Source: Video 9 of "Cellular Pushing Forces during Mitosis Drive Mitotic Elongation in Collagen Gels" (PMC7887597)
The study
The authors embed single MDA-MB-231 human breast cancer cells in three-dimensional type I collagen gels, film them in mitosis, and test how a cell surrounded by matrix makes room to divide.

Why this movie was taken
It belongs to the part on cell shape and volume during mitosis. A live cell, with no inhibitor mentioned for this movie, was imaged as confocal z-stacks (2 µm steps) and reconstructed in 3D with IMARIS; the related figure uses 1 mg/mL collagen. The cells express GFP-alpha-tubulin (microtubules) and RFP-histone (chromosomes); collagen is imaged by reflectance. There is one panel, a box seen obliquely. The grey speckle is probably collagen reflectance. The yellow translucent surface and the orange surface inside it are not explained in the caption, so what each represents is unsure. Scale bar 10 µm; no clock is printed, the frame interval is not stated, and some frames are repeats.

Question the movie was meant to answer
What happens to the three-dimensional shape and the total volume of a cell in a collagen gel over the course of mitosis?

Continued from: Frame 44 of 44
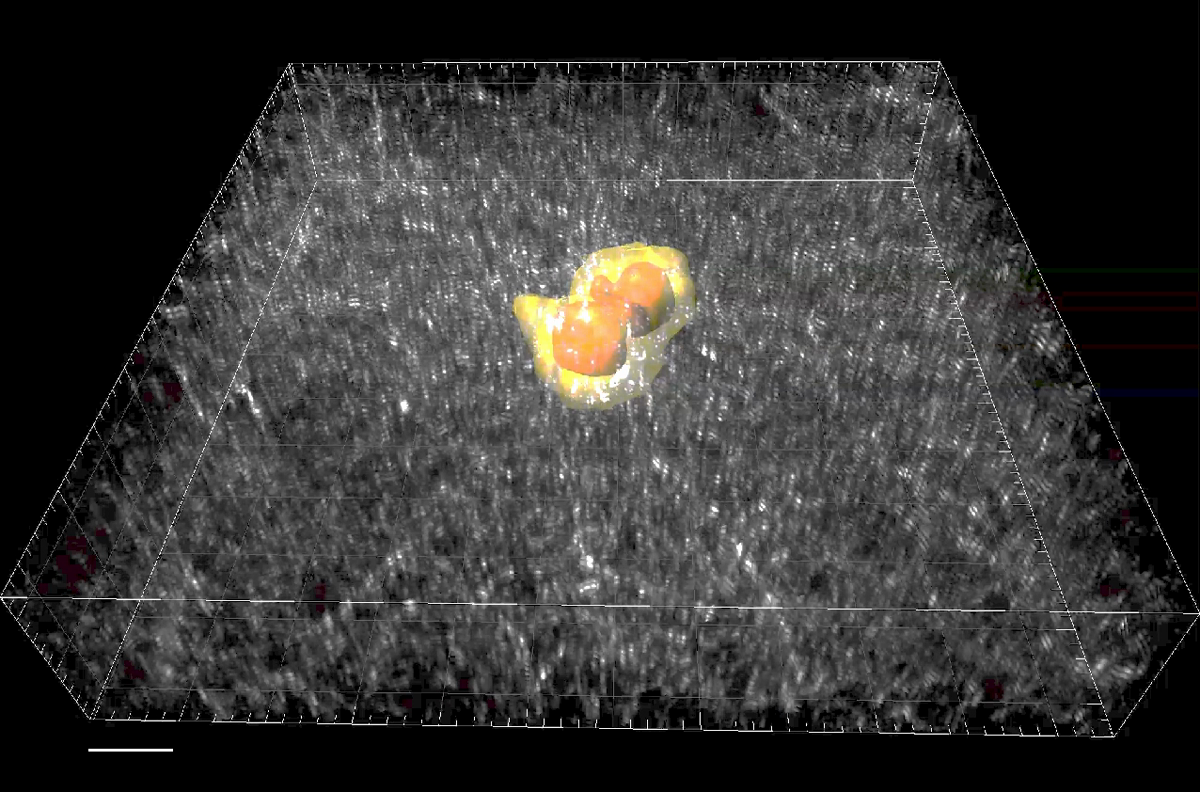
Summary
A cell dividing inside collagen rounds up, builds a spindle, then elongates and cleaves while fibrils surround it. In other cells, a stiff actomyosin cortex and osmotic pressure hold the sphere, the spindle separates the chromosomes and lengthens, and a contractile ring cuts between them.

This movie samples three apparent time points, each held over about 15 frames. The real intervals are unknown, so no rates can be given. In frames 1–15, the cell is nearly spherical, about 17–18 µm across, with one lobed inner mass. In frames 16–30 it remains round, but the mass is a smoother bar, about 14 by 8 µm, lying obliquely. From frame 31, the cell has elongated along a similar axis to about 23 µm, a quarter longer than at the second time point and a third longer than at the first. Its waist has drawn in by about 2 µm on each flank, and the inner mass has become two bridged lobes, consistent with anaphase or later. It stays so to frame 44, and completed cleavage is not shown. The collagen shows no clear outward shift, but the view stacks fibrils through the depth of the gel. In the study's other movies, dividing cells push fibrils outward along the division axis and draw them in beside the furrow, so this cell probably does too.

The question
The movie answers the question partly. The shape change is clear, if the outer surface is the cell boundary: the cell is near-spherical in frames 1–15, still round in frames 16–30, and elongated with an indented waist in frames 31–44. Total volume is not answered. The projected outline grows by about 7% and then by a further fifth. Assuming a circular cross-section, that would be a volume gain of roughly 7% and then 10–15%, but depth cannot be judged from one oblique view and one 2 µm section is an error of similar size, so both constant volume and a moderate gain remain possible. The surface volumes from the reconstruction, measured in several cells, would be needed. The movie also begins after rounding, so any change at mitotic entry would be missed. Other work disagrees on that step: a review reports 10–30% swelling in early mitosis (PMC7423972), whereas membrane-outline imaging found a loss of volume by metaphase and recovery before the daughters separate (PMC2198941).

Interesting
1. The inner mass lies obliquely before the cell elongates (frames 16–30), and the two lobes later lie along a similar direction (frame 31). Its size and its change from bar to two bridged halves resemble the tubulin-bright spindle in another of the study's cells. If it is the spindle, the division axis was set while the cell was still round, perhaps by cortical or matrix cues; in collagen, the long axis of elongated mitotic cells predicts the division axis (PMC4872764). Confidence is moderate, because the surface is not identified and chromatin is not excluded. Displaying tubulin and histone separately, in gels with aligned fibrils, would test this.

2. One daughter half carries a pointed extension near the indentation (frames 31–44), reaching about 3 µm beyond the earlier outline. It rises where the round cell already had a faint point, which suggests a residual attachment or early protrusion more than a new bleb, although nearly all MDA-MB-231 cells withdraw their protrusions before dividing in collagen (PMC4872764). The shape is clear but its cause is not, and surface drawing could exaggerate it. Faster imaging with membrane and F-actin markers would separate these.

3. The indentation looks deeper on one side, but much of that comes from the extension, since both flanks have moved inward by about the same distance. The movie therefore gives no good evidence for asymmetric furrow ingression or for collagen resisting one side. The two halves differ in projected width, about 18 against 14–15 µm, which could be unequal daughters or a tilted division axis. Volumes of the two halves, with myosin II or anillin imaging of the ring, would distinguish these.

